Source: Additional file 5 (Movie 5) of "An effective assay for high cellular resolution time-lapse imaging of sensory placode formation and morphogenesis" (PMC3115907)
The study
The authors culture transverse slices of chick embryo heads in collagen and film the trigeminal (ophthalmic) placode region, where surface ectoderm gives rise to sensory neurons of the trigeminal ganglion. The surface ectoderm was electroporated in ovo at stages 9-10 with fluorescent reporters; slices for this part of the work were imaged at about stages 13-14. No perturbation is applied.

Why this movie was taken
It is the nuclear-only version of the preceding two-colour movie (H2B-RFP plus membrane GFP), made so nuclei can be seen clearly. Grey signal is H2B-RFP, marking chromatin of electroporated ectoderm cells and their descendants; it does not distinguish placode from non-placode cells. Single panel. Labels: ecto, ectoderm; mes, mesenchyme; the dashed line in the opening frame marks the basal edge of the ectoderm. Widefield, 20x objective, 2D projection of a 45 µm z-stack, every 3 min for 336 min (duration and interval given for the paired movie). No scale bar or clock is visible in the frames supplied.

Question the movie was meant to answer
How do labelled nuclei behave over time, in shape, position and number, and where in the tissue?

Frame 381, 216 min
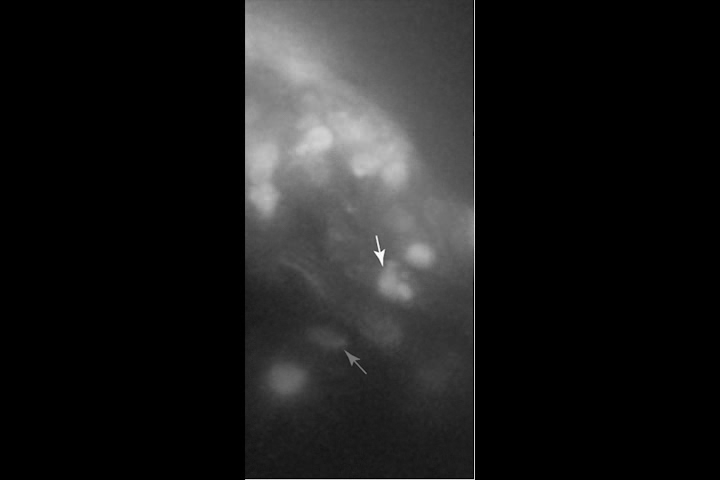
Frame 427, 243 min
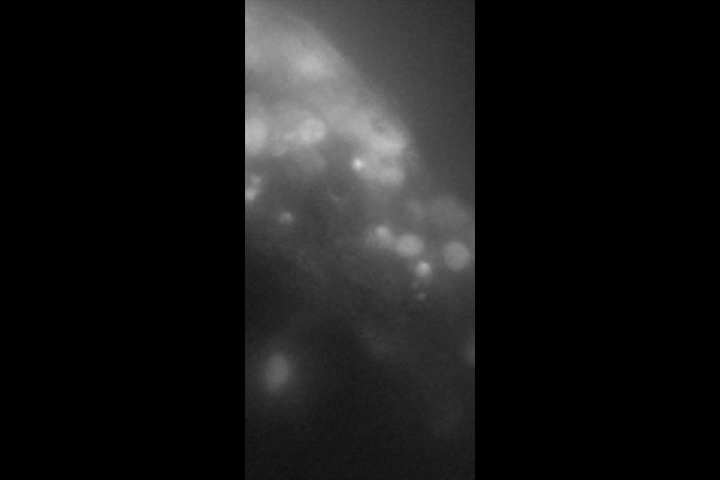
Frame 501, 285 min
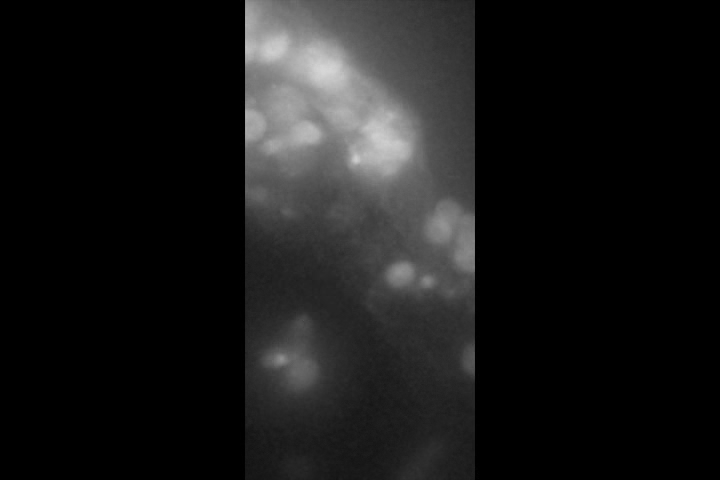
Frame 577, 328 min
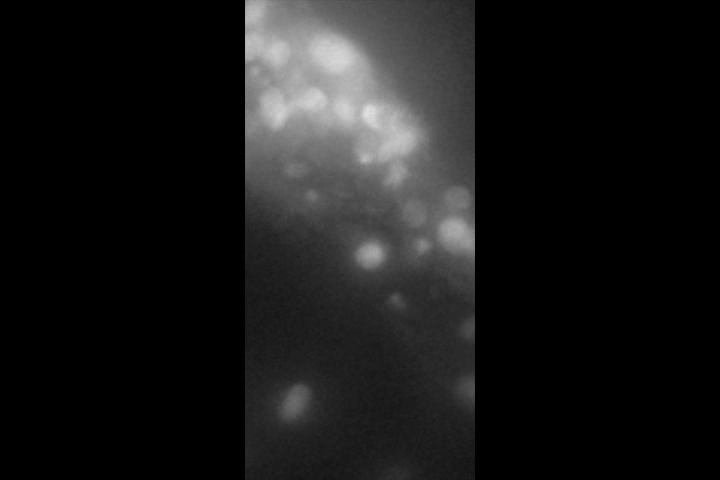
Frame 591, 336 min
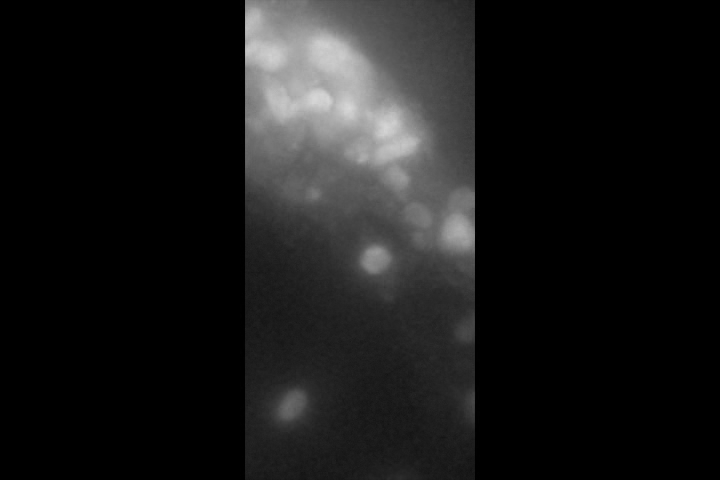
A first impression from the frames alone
A dim full-sized nucleus appears just as the stationary bright body starts to move, and the two leave through one gap. Seen: the arrowed cell's compact product stays beside the oval nucleus from about 230 to 257 min. It then moves basally quickly, and by 269 min a dim full-sized nucleus that was not distinct at 259 lies just apical to it. Both pass the same gap. The nucleus is drawn out along the path at 278, and both cross the mesenchyme in the same order. Inference: the timing suggests the dim-nucleus cell causes the movement. It may have engulfed a condensed product and be carrying chromatin out, so H2B-RFP exit would not equal exit of a viable cell. The alternative is a small ingressing daughter followed by a second cell through a shared basement membrane opening. The widening gap before they leave the field weakens the cargo reading but does not exclude it, because a migrating cell can be long.

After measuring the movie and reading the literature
Chromatin lump leaves ectoderm with a migrating cell
In one event in a chick head slice, a small lump of condensed chromatin that the authors present as an ingressing daughter cell leaves the ectoderm together with a second, dimmer nucleus; the two stay paired for about an hour, apparently in or against one long migrating cell, but whether the lump is inside that cell could not be shown.

What could not be shown comes first. Whether the chromatin body is inside the migrating cell remains open: the projected membrane test was equivocal, no death marker exists, and this is one event in one recording.

Placodal cells leave the ectoderm through its basal side to become sensory neurons. The paper uses this sequence as an example of a cell that divides and then ingresses (Figure 2C). The reader suspected that a remnant is being carried by another cell.

The sequence is real, with corrections. The upper product of the arrowed event shrinks from about 26x23 to about 13x13 pixels and is still compact at 288 minutes, with a brief broadening at 267-273. It is not stationary: it jumps before 246 minutes, which weakens its link to the arrowed product, drifts slowly until 258, then runs basally. A dim nucleus becomes resolvable beside it at 261-264 minutes; it may have been hidden by glare earlier. Both pass one gap and the nucleus is drawn into a rod.

The pair then leaves the field. Additional file 7 is the adjoining field of the same recording: registration peaks at simultaneous frames and predicts the body to within three pixels. There the body keeps to one pole of the nucleus in 12 of 12 frames. By eye, both lie in one spindle with a process ahead of the body. Measured, membrane signal at the body exceeds both flanks in only 6 of 12 frames, and in others the body sits on the shoulder of the ridge. Another bright body that rides outside its neighbours also shows raised green signal, so glare can imitate enclosure.

Its origin suggests debris. In the two-colour movie it sits among rounded membrane lumps and leaves at least one behind. The preceding 'division' has no clear metaphase plate, and its pieces part, rejoin and condense. Mitotic daughters elsewhere look rounded within about 20 minutes, by eye only.

My reading is that a migrating labelled cell carries a chromatin remnant, about 70%: engulfed 43%, attached outside 27%. Two overlapping cells and a fragment of the cell's own nucleus remain. Co-travel is seen; death, uptake and cause of movement are inferred.

The paper shows the pair, and an unexplained arrowhead in Figure 3A appears to mark the same cell. Clearance of dead cells by embryonic epithelial neighbours is established (PMC13522565; PMC8085119). Only the carrier, a cell itself leaving a placode, would be new. The modest conclusion is that this example is weak evidence for ingression after mitosis; the original z-stacks could decide.

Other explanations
1. Remnant attached outside or pushed along: about 27%. For: the control body (S7 frames 64-90) travels beside cells outside their outlines, and in several frames our body is on the shoulder of the GFP ridge. Against: a process extends ahead of it in the projected outline.
2. Two cells in sequence through one opening, the body a live daughter (closest to the paper): about 15%. For: common exits are described by the authors; the gap widens at t=282-285; overlap in z is possible. Against: they close up and stay paired; no second outline; no expansion to an interphase nucleus.
3. The cell's own chromatin (micronucleus or lobe): about 11%. For: the pair looks like one cell. Against: the body was apart from this nucleus, beside other nuclei, before t=261 as far as can be resolved, and is much brighter.
4. Macrophage or neural crest carrier, or a display artefact: about 4%. Against: the carrier nucleus has H2B-RFP, its cell has membrane GFP, and it emerges from electroporated ectoderm; S4, S5 and S7 agree.

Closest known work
Opened:
- PMC13522565 (zebrafish, live imaging; passages read): nearest opened. Embryonic epithelial cells, as non-professional phagocytes, engulf apoptotic cells at their basal surface. Same: embryonic epithelial clearance of apoptotic bodies, live. Differs: shown directly with molecular tests, in cells that stay in a cohesive epithelium. Its reference list also names work on non-professional efferocytosis in epithelial morphogenesis and on mesenchymal cells clearing dead footplate cells (not opened).
- PMC8085119 (mouse blastocyst; passages read): more than 20% of apoptotic cells engulfed by neighbours; its authors also could not always tell internalised from non-internalised bodies. Differs: fixed, no migration.
- PMC3115907 (source): same pair, read as division then ingression.

Abstract openings only: PMC7612538 (Drosophila macrophages), PMC10651105 (otic neuroblast delamination).
From memory, not found or checked: neural crest and glial precursors engulfing dead cells.

Left as new, if real: the carrier is an ectoderm-derived cell that is itself leaving a placode, in one event. No paper on that was found (open titles and abstracts only).

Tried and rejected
- Duplicate, splice or hold artefact: rejected.
- GFP profile as a test of enclosure: run, equivocal, 6 of 12 frames, with a control that can look similar. Not used as support.
- S4 GFP around the pair: too faint.
- S6: same recording, ends before the exit.
- Second enclosed example: none; the S7 candidate lies outside outlines.
- S3 re-expansion control: quantitative crop missed the daughters; by eye only.
- Micrometre sizes: avoided, pixel size not given.

